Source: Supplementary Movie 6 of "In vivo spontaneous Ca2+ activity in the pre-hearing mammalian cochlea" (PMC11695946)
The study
The authors surgically open a small window in the bone over the apical coil of the cochlea of live, anaesthetised mouse pups, leaving the membranes beneath intact, and use two-photon imaging to follow calcium in inner hair cells, supporting cells and the nerve terminals that contact the hair cells.

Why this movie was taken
It is the example recording for the afferent (spiral ganglion neuron) terminals around inner hair cells, in a postnatal day 4 Snap25-GCaMP6s mouse with no sound stimulus. GCaMP6s is shown in grey and gets brighter when calcium rises; the hair cells are not separately marked. The same recording is shown twice: "original" (top) and "processed" (bottom; smoothed, out-of-focus frames replaced, lateral drift corrected). Apparent freezes are still images replacing motion artefacts, such as those from breathing. Printed clock 0 to 186 s, played at 3x speed. Scale bar 10 µm.

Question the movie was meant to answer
Does calcium in the terminals change over time without stimulation and, if so, where, how often, and how does the timing compare between different parts of the field?

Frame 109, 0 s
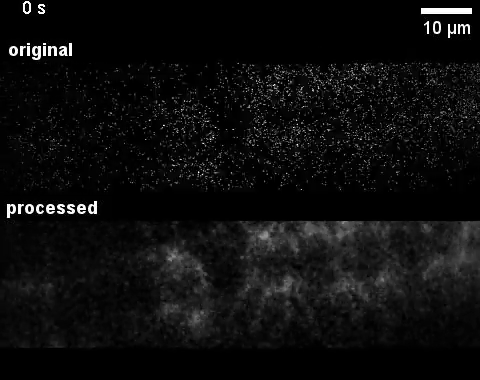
Spiral ganglion neurons send their peripheral fibres to the inner hair cells, where the terminals crowd around each cell's base and sides. At postnatal day 4 the mouse is still about a week from hearing, and the immature cochlea generates its own activity. In other preparations supporting cells release ATP, their potassium efflux depolarises nearby hair cells, and the hair cells fire calcium action potentials and release glutamate onto the terminals (PMC7015667). Hair cells may also fire intrinsically, with the ATP signal only raising their rate (PMC5242392). GCaMP6s reports calcium in the terminals, a slow proxy for their firing. Efferent endings might also carry the sensor, because this line expresses it in all neurons.

Several groups of terminals already appear active. GCaMP6s is bright around one cell-sized space, about 10 µm across, and along most of the remaining row beyond a dark gap, while the opposite third of the row stays dim. The dark gap is about one hair cell wide, so the terminals on that cell may be silent between active neighbours. One moment cannot separate raised calcium from denser terminals or sharper focus, but such patchiness along a regular row of cells makes activity the likelier reading.

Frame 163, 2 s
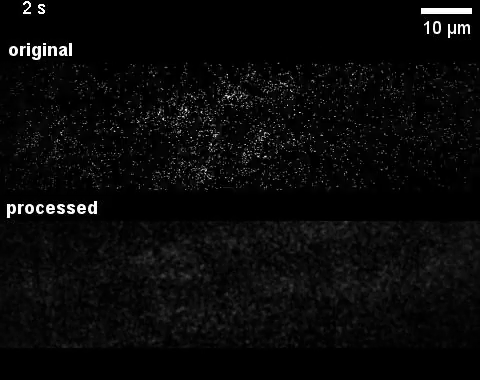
The terminals' GCaMP6s signal falls in both groups, by half within about 0.7 s, and is close to rest by 1.5 s, in the original photons as well as the processed record. Calcium is probably being cleared by pumps and exchangers after a response that began before the recording; this rate is plausible for GCaMP6s. The third of the row that was already dim hardly changes, so the loss is not a uniform fading of the whole field, although a focus shift could add to it. Neighbouring terminals were probably recovering together after hair cells stopped releasing glutamate.

At 2 s a new rise probably begins. Photons in the original gather on both sides of the hair cell row over about 25 µm, including the stretch around the previously silent gap, while the far end stays sparse. That is not simply the earlier pattern coming back into view, so renewed glutamate release onto a different set of terminals is more likely than tissue movement. The processed view shows no matching rise, probably because a substituted frame is held, and persistence is still needed to confirm it.

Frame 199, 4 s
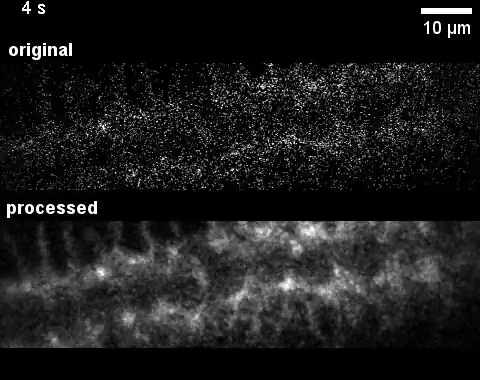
Terminals along the whole row now join a broad, shared calcium rise that recruits them in order. From the stretch active at 2 s, GCaMP6s spreads within a few tenths of a second to the end bearing fine processes and to about 70 µm of the row. The opposite end lags, joining over roughly another second and reaching its height by about 4 s, when terminals at the first end are already dimming. The original follows the same order, so a change of focus cannot explain it, even though photons vanish briefly near 3 s as the tissue moves. This set includes hair cells whose terminals were dark at 0 s, making it a second response rather than the first coming back into view.

The active terminals form two strands flanking a dark lane, probably the row of unlabelled hair cell bodies wrapped on both sides. Fine processes, 5 to 6 µm apart, leave one strand and rise with it. They may be fibres heading between pillar cells toward the outer hair cells, afferent or efferent. Supporting-cell ATP and potassium, unseen here, probably depolarised this stretch, with the drive reaching the late end last.

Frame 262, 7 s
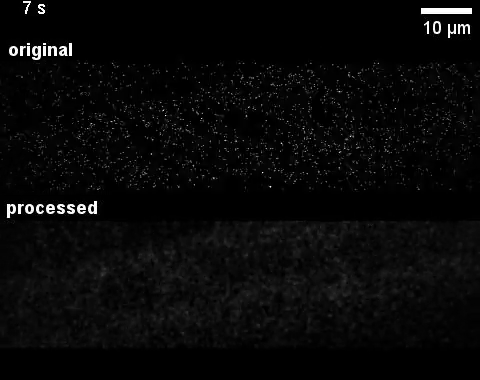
The terminals are returning to rest after the shared calcium rise, and not all at the same moment. GCaMP6s falls first at the end with the fine processes, which was recruited early, then along both strands, steeply from about 4 to 5.5 s and more slowly to a dim level by 7 s. Photons in the original thin in the same order, and the strands around the hair cell row keep their layout while they dim. That graded fade fits pumps and exchangers removing calcium after glutamate drive from the hair cells weakens, followed by slow calcium unbinding from the sensor.

The response covered nearly the whole visible row, roughly 95 µm or about ten hair cells, so the terminals on many neighbours were active together, as expected from a supporting-cell ATP event. The fine processes fade too, so calcium probably rose in fibres as well as terminals. A stretch just beyond the middle stays visible slightly longer, perhaps because the hair cells there kept releasing glutamate longer or drove a larger rise.

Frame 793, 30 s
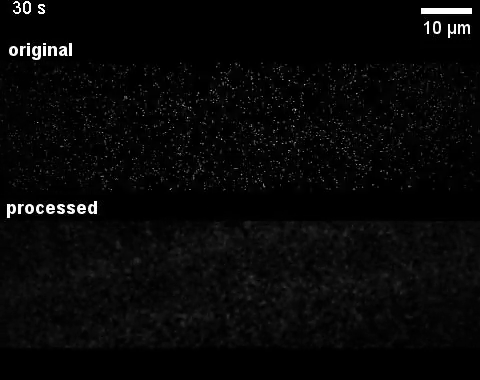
The terminals stay at rest for the whole interval, with no group showing a GCaMP6s rise that outlasts the flicker between moments. The two strands remain just discernible until roughly 14 s, then become harder to separate from the background, so any last calcium decline is small and slow. Photons remain sparse in the original too, so the quiet is not created by processing.

This long, steady low level fits the earlier signal being a discrete event that ended rather than ongoing firing, although a lasting focus shift could also hold the terminals dim. In other preparations, immature hair cells are driven intermittently, with silent gaps of tens of seconds between supporting-cell ATP events. Probably no such event is now reaching this stretch, so glutamate release is too weak or sparse to raise terminal calcium detectably. Isolated spikes or small inputs at single terminals could still be lost in the noise, so the silence applies to large, shared responses.

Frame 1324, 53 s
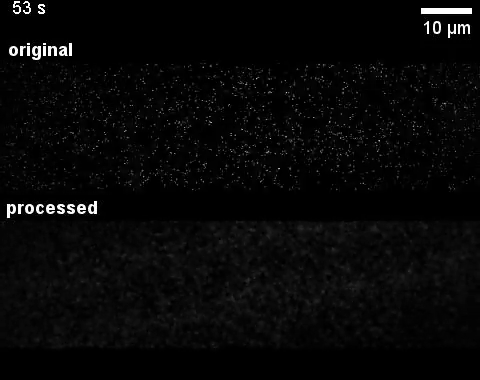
The terminals remain at rest, with no group along the hair cell row showing a GCaMP6s rise that stands out from the flicker. Near 49 s photons thin across the whole field in the original and recover by 53 s, while the processed level barely shifts. A loss that is shared and brief is more likely tissue movement than calcium leaving every terminal at once.

The quiet since about 7 s has now lasted some 45 s, so the early response looks increasingly like one discrete episode. Faint traces of the two strands seem to surface around 38 to 45 s, which would argue weakly against a lasting loss of focus, though they are close to the noise. Probably the hair cells here are releasing too little glutamate to load the terminals with calcium, as expected between supporting-cell ATP events. A brief response, or one confined to a few terminals, could still have been missed.

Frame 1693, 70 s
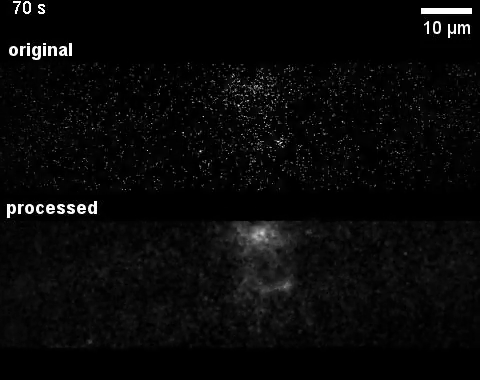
Terminals around single hair cells become active by themselves at several places along the row, ending the long quiet. At 59 s GCaMP6s rises for about 2 s around one cell-sized space at the end bearing the fine processes, and the process beside it brightens while its neighbour does not. At 64 s two groups about 60 µm apart, one toward that end and one at the opposite end, rise almost together while all terminals between them stay dark. From about 67 s, and strongly by 70 s, a patch roughly 12 µm wide rises near the middle, bright in one strand with a thinner arc opposite. Photons gather at each place in the original, so tissue movement is an unlikely cause.

Afferent type I fibres each contact a single hair cell (PMC6447598), so calcium action potentials in one cell, releasing glutamate on several sides, would give this pattern. Such isolated firing fits intrinsic hair cell activity (PMC5242392), though a small supporting-cell event could have reached only that cell, and efferent endings could contribute. The coincidence of the two distant groups at 64 s may be chance.

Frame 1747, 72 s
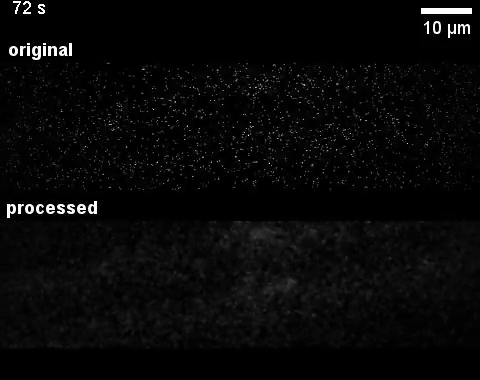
The terminals around this one hair cell finish a burst and return almost to rest. GCaMP6s climbs further just after 70 s, as the weaker arc strengthens and signal fills the flanks of the dim cell-sized space. Both sides then fade together, falling steeply by about 71 s and leaving only faint traces at 72 s. Photons concentrate and thin out in the same place in the original, while scattered signal elsewhere persists, so loss of focus is unlikely.

The active patch keeps fairly sharp borders along the row and never visibly spreads to neighbouring terminals. That strengthens the single-hair-cell reading: one cell probably released glutamate around its surface, then stopped firing, letting pumps and exchangers clear calcium from its terminals. Efferent branches often reach several hair cells at this age, so they fit such tight borders less well. Whether a supporting cell triggered the burst remains unseen, but a spreading ATP wave looks unlikely.

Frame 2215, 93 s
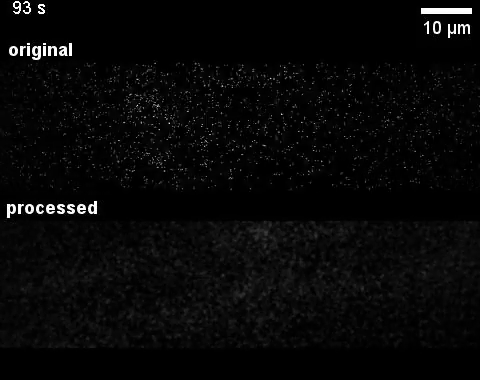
Terminals around separate hair cells are taking turns to become active, and one of them repeats. At 75 s GCaMP6s rises in the group at the end with the fine processes, roughly 45 µm from the 70 s burst and at the site that responded at 59 s; it is gone by about 77 s. Between 80 and 83 s two short rises follow each other about 10 µm along from the 70 s burst, bright in one strand with a weaker arc opposite. At 90 to 92 s the terminals of the 70 s burst respond again, also on both sides. Photons concentrate at each site in the original, arguing against movement or processing artefacts.

The spacing of these sites suits neighbouring inner hair cells, each probably releasing glutamate onto its own terminals. Delays of several seconds and quiet between the bursts fit independent firing better than one shared supporting-cell event, though weak sequential drive is possible.

At 93 s photons cluster on both sides of another cell-sized space, but the processed record does not follow, perhaps because a substituted frame is shown. This may be a new response and needs to persist to count.

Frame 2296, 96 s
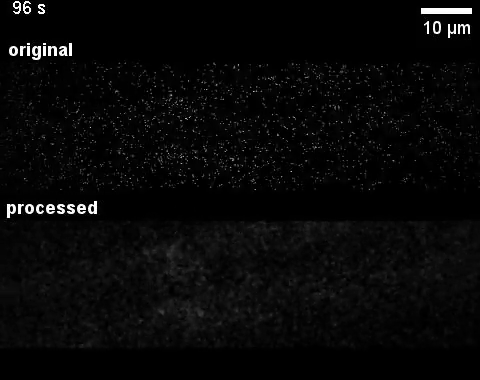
Terminals around two nearby hair cells now become active almost together, confirming that the photon clusters at 93 s marked a real response. GCaMP6s brightens in both strands beside one cell-sized space, joined by an arc along its flank, and in a second group about 15 µm along the row, the same one that fired at 70 and 90 s. The second group is already fading by 94 s, while the first brightens further, then dims steeply near 95 s, leaving faint traces at 96 s. The original follows the same order, so movement cannot explain the offset, although lost focus near 95 s blurs the exact decay.

Two hair cells probably released glutamate in overlapping bursts, one outlasting the other. They are spaced about two hair cells apart, and terminals between them stay much dimmer. A small supporting-cell event could have reached both, or independent firing could have coincided; bursts therefore need not alternate. Two fine processes leaving the first group brighten with it while those farther along do not, so calcium rises in particular fibres tied to that hair cell and not only in terminals.

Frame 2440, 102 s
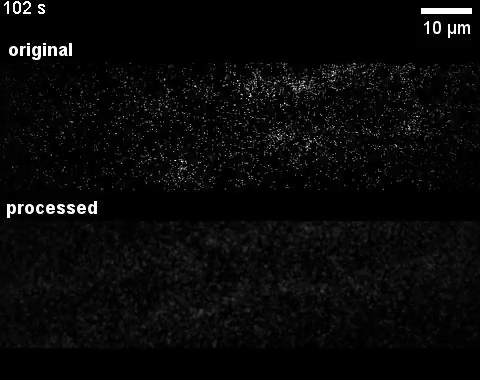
The terminals around the hair cell that was active at 93 to 96 s are not fully at rest. GCaMP6s comes back faintly on both sides of the same cell-sized space at 98 s, and again more clearly at 100 s, fading to near background by 101 s. Photons gather there in the original too, while the rest of the row stays dim. This hair cell probably fired further short bursts, each releasing glutamate onto its own terminals. However, lingering calcium moving in and out of focus could also give such brief returns, because GCaMP6s itself decays slowly.

At 102 s photons suddenly cluster in both strands along at least 45 µm of the row, much of it quiet until a second earlier. A shared event, perhaps supporting-cell ATP reaching several hair cells, may be starting. The processed record does not yet follow, probably because a substituted frame is shown, and refocusing could also reveal both strands at once, so this rise needs to persist to count.

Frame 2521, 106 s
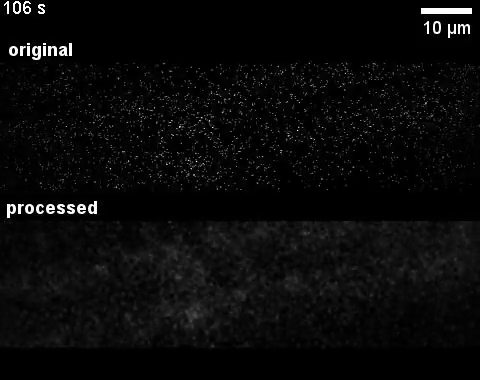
Terminals around many neighbouring hair cells now fire together, confirming that the photon clusters at 102 s began a shared response. By 103 s GCaMP6s is high in both strands along roughly 75 µm, outlining dark hair-cell-sized spaces. The remaining end joins less than a second later, along with its fine processes, while the rest is already near its peak. All then fade together, most steeply between 104 and 105 s, leaving weak signal mainly around one cell at 106 s, the one that fired between 93 and 101 s. Photons follow the same order in the original.

Supporting cells probably released ATP widely enough to depolarise this whole stretch, with the late end reached last. Shared excitation through potassium could do this; the supporting cells are unseen, so direction and source remain guesses. At 3 to 4 s it was the opposite end that joined last, so recruitment does not follow one fixed direction along the row. Broad events here, separated by about 100 s of rest and local bursts, thus coexist with single-cell bursts.

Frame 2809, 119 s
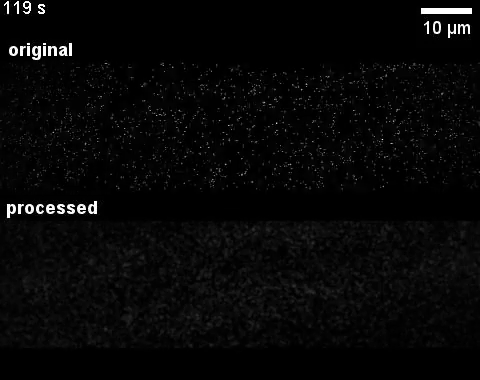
The terminals are mostly back at rest after the shared response. GCaMP6s around the last active hair cell falls to background by 108 s, so calcium there was cleared within a few seconds of the broad peak, probably because that cell stopped releasing glutamate slightly later than its neighbours.

One hair cell then interrupts the quiet. From about 109 to 113 s, GCaMP6s is raised in two successive phases around one cell-sized space, brighter in one strand with a weaker patch opposite, about 25 µm along the row from that last active cell. It is the site that responded at 81 to 83 s. Photons gather on both sides there in the original too, so the response is modest but convincing. This hair cell probably fired two bursts while its neighbours stayed silent, perhaps intrinsically or helped by lingering potassium after the broad event.

Photons also gather at one end of the row at 114 s, but the processed record does not follow and they disperse at once, so tissue movement is as likely as a calcium rise. The terminals then remain quiet to 119 s.

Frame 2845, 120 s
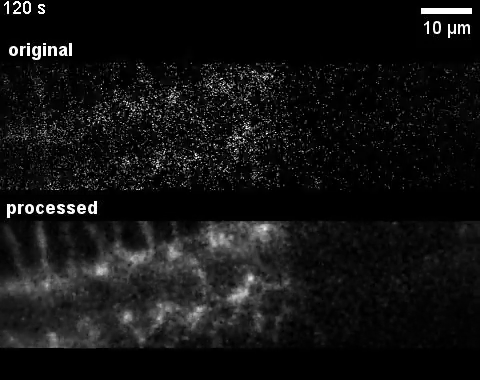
Terminals around several neighbouring hair cells fire in a new shared response that recruits the row in sequence. GCaMP6s rises first at the end bearing the fine processes, reaches about 30 µm along both strands, and a fraction of a second later covers about 55 µm. Recruitment then pauses at a fairly sharp border while terminals behind it brighten; those beyond stay dark. Photons in the original follow the same order, so refocusing is an unlikely explanation.

Supporting cells near that end probably released ATP, and potassium then depolarised successive hair cells until each released glutamate. Recruitment is much faster than supporting-cell calcium waves known from other preparations (roughly 10 µm/s), so hair cells may be crossing firing threshold in quick succession within a shared depolarisation. The border could mark where that drive becomes too weak.

This end joined last at 103 s, so the source or direction probably varies. Coming some 17 s after that event, this response also shows that the 100 s spacing noted earlier is not a fixed interval.

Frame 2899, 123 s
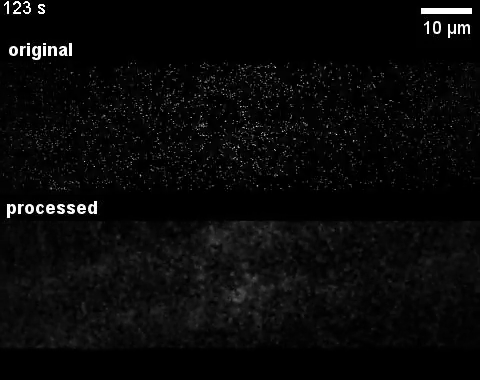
The terminals are recovering in roughly the order they were recruited. GCaMP6s falls first at the end bearing the fine processes, which fade with it by about 121 s. The last group to join, some 15 to 17 µm of the row just behind the border, brightens slightly further, holds until after 121 s, then dims to faint traces by 123 s. Patches elsewhere started nearly as bright, so its persistence is not simply a higher starting level. Photons stay concentrated there longest in the original too, although brief blurring adds uncertainty.

The one or two hair cells in that group probably kept releasing glutamate after their neighbours stopped, either because the depolarising drive reached them later or because they fired extra action potentials. Pumps and exchangers then cleared the terminal calcium. Terminals beyond the border never visibly respond, so recruitment stopped there rather than pausing, as the 120 s note put it. Shared events can therefore engage only part of the row.

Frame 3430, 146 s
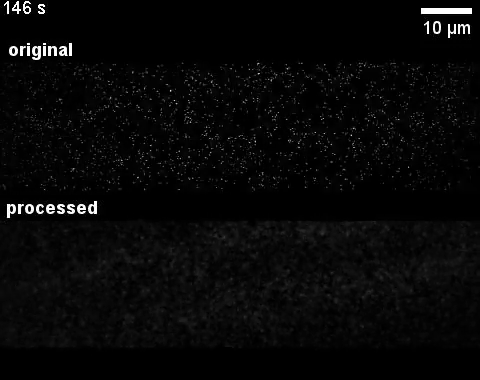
The terminals finish recovering from the partial shared response and then stay at rest, with no GCaMP6s rise anywhere along the hair cell row that stands out from the flicker. The traces around the last-active group, still visible at 123 s, are gone by 126 s, so calcium there was cleared within about 5 s of its peak. A faint glow near the same place at 130 s is too weak, and too poorly matched by photons in the original, to count as another burst.

The hair cells here are probably releasing too little glutamate to load their terminals detectably. Two shared responses 17 s apart, followed by more than 20 s of quiet, suggest that broad events can cluster between longer pauses, though three episodes are too few to establish a pattern. Single-cell bursts lasting 2 to 3 s could have been missed.

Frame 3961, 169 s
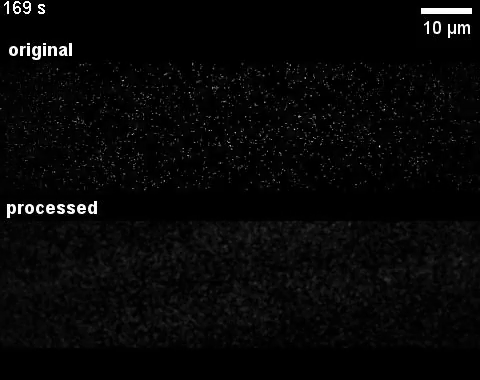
Terminals around one hair cell break the quiet partway through this interval. Between about 154 and 157 s GCaMP6s rises in two steps in a patch roughly 10 to 12 µm wide, bright in one strand with a weaker arc on the opposite side, and photons gather at the same place in the original. This is the group that burst at 70, 90 and 93 s, so the same hair cell has probably fired again and released glutamate onto its own terminals. The rest of the row stays at rest before and after, with no rise elsewhere that exceeds the flicker.

No broad response has followed the partial one at 120 to 123 s, so by 169 s the shared drive has been absent for more than 45 s. Supporting cells probably release too little ATP here to depolarise neighbouring cells together, while one excitable hair cell can still cross threshold by itself; whether it does so intrinsically or with weak local help cannot be seen. Resting photon density is only a few per cent lower than early in the recording, so neither bleaching nor a lasting loss of focus explains the quiet.

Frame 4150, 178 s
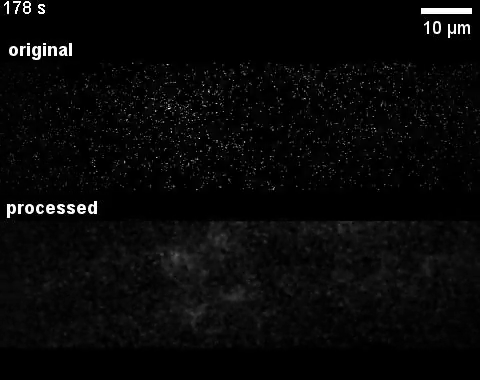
The terminals around one or two neighbouring hair cells become active again, about 20 s after the last single-cell burst and some 55 s after the last broad response. GCaMP6s stays at background until 176 s, then by 178 s rises in both strands along about 15 to 18 µm of the row, with brighter spots on either side of a dimmer space. Photons concentrate in the same stretch of the original, while most of the row stays dim, so refocusing of the whole field is unlikely.

Glutamate was probably released on both sides of the hair cell, as in the earlier local bursts. The active stretch includes the cell that fired repeatedly between 93 and 101 s and probably its neighbour. The patch is slightly wide for a single cell, so a small supporting-cell event could have reached two, or this could be the start of a broader response. A faint glow in one strand elsewhere at 175 s is gone by 176 s and is too weak to count.

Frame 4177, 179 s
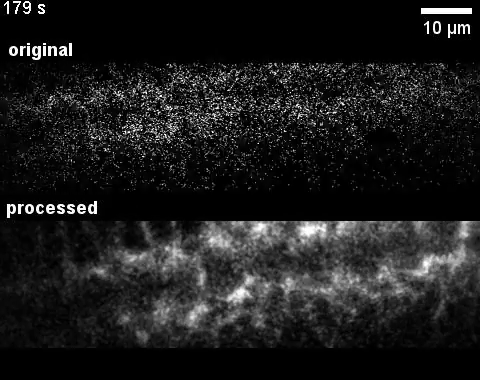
The terminals around most hair cells in this stretch now fire in another broad, shared response. In well under a second, GCaMP6s jumps in both strands along roughly 65 to 70 µm, including parts that were dark at 178 s. Recruitment then reaches about another 10 µm at the end with the fine processes, which brighten too. Photons in the original rise in the same order, so processing did not create the response.

The 178 s patch was therefore probably the leading edge of a broad event, not an isolated burst. Because distant terminals joined so quickly, the hair cells probably crossed firing threshold nearly together during a shared depolarisation, perhaps from supporting-cell ATP and potassium, and released glutamate. The fine-process end joins late, as at 103 s but unlike 120 s, supporting a variable source or direction. This event follows the last broad one by almost 60 s, so the spacing is irregular. By 179 s the raw tissue is displaced, so slight dimming in the processed view cannot yet be read as calcium clearance.

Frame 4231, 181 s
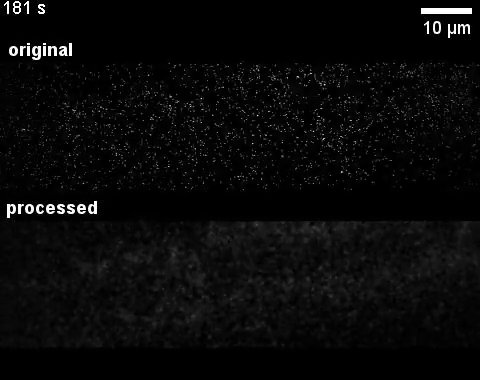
The terminals recover together from the broad response, with almost the whole row near rest by 181 s. By about 180 s GCaMP6s is clearly lower along most of both strands, then fades to faint traces within roughly another second. The original regains its two-strand layout before thinning the same way, so the tissue displacement noted at 179 s does not explain the loss. The fall is probably real calcium clearance once the hair cells stop releasing glutamate, although its exact start is hidden by a held processed image.

The end with the fine processes seems to extend around 180 s in the processed view while other terminals dim. The original shows that this end was already raised just after 179 s and then fell in step with the rest, so the apparent late extension comes from the held image and gives no sign of further recruitment. The hair cells probably stopped firing nearly together as the potassium drive subsided. Signal lingers only slightly around the cell active at 93 to 101 s, less than it did at 106 s.

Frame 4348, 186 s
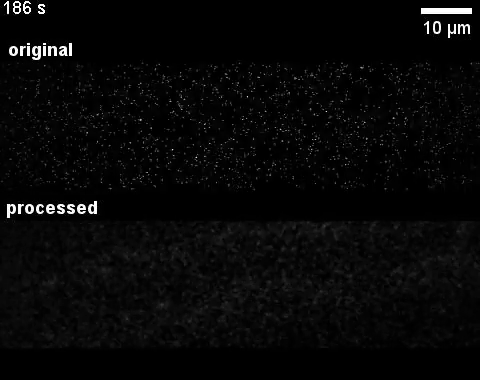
The terminals around what is probably one inner hair cell fire again just after the broad response, then the whole row returns to rest. GCaMP6s is near background by 182 s, rises by 183 s in a patch about 10 µm wide on both sides of the row, and is almost gone within about 1.5 s. Photons in the original cluster at the same place at 183 s. They have thinned at 184 s while the processed patch persists, possibly because a frame was substituted, so the decay is poorly timed. This is the site that fired repeatedly from 93 to 101 s and lingered after the broad response at 103 s.

That hair cell probably fired extra action potentials as the shared depolarisation faded, releasing glutamate onto its own terminals, and it seems more excitable than its neighbours. The 181 s suggestion that the hair cells stopped nearly together needs this exception.

Without sound, this stretch thus showed five broad events, the first already under way at 0 s, and about a dozen local episodes at six sites along the row. The supporting-cell trigger remains inferred.

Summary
Before hearing begins, spiral ganglion neuron terminals are driven by inner hair cells, which release glutamate when they fire calcium action potentials. In other preparations ATP from supporting cells triggers potassium efflux that depolarises hair cells (PMC7015667), though hair cells can also fire intrinsically (PMC5242392). Here only GCaMP6s in the nerve endings is visible, in two strands flanking a row of cell-sized dark spaces, probably hair cell bodies. A response already under way at 0 s faded within 1.5 s, and a second swept the whole row from 2 to 4 s, fading by 7 s. Terminals then stayed quiet until 59 s. Groups around single presumed hair cells next burst at 59, 64, 70, 75, 81–83, 90–92 and 93–101 s. Most of the row responded together at 102–106 s, and about 55 µm of it at 120–123 s, stopping at a fairly sharp border. Between these, one cell fired at 109–113 s, and another at 154–157 s. The last broad response came at 178–181 s, a local burst followed at 183 s, and the row was at rest by 186 s.

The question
Yes, terminal calcium changes without sound. I count five broad events, the first truncated (about 1.6 per minute), with onsets at or before 0 and near 2, 102, 119 and 177 s, plus about a dozen local episodes at six sites, clustered mainly between 59 and 113 s. Broad events recruit terminals across 55–95 µm within about 1 to 1.5 s, with measurable lags along the row. Local bursts stay around one presumed hair cell, about 10 µm of the row, occasionally two at once, while neighbours remain dark. The movie answers where and when clearly for this stretch, but fine timing only partly, because of sparse photons, substituted frames and movement. Frames near 3, 70, 91, 103, 120, 155 and 179 s show activity; 30, 53 and 146 s show rest. At 2 and 102 s the original shows a rise the processed view lacks.

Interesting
First, recruitment order differs between events. The end with fine processes joins last at 103 and 179 s but leads at 120 s, when recruitment stops at a border, and at 3 s the opposite end is last. The trigger site probably varies; confidence is moderate, from four events. Another recording of this study shows supporting-cell waves coinciding with responses spreading farther along the hair cell row, but the supporting cells are unseen here. Imaging supporting-cell, hair-cell and terminal calcium together would test this, as would purinergic block.

Second, local bursts return to the same few sites: one fires at 70, 90, 93 and 155 s, and its neighbour but one at 93–101 and 183 s, after lingering at 106 s. Some hair cells may be more excitable than others. I am confident about the repeats, less about their cause; isolated hair cell transients in live pups have been taken as intrinsic (PMC7618385). Labelling hair cells and blocking ATP receptors or glutamate release would separate intrinsic firing from local drive.

Third, individual fine processes brighten with the terminals of the nearest hair cell at 59, 75 and 93 s while neighbouring processes stay dark. Each probably belongs to fibres tied to that cell, which suits local afferent branches better than widely branching efferents, but their identity is uncertain. Sensors restricted to type I or type II afferents or to efferents, with volume imaging, would resolve it.

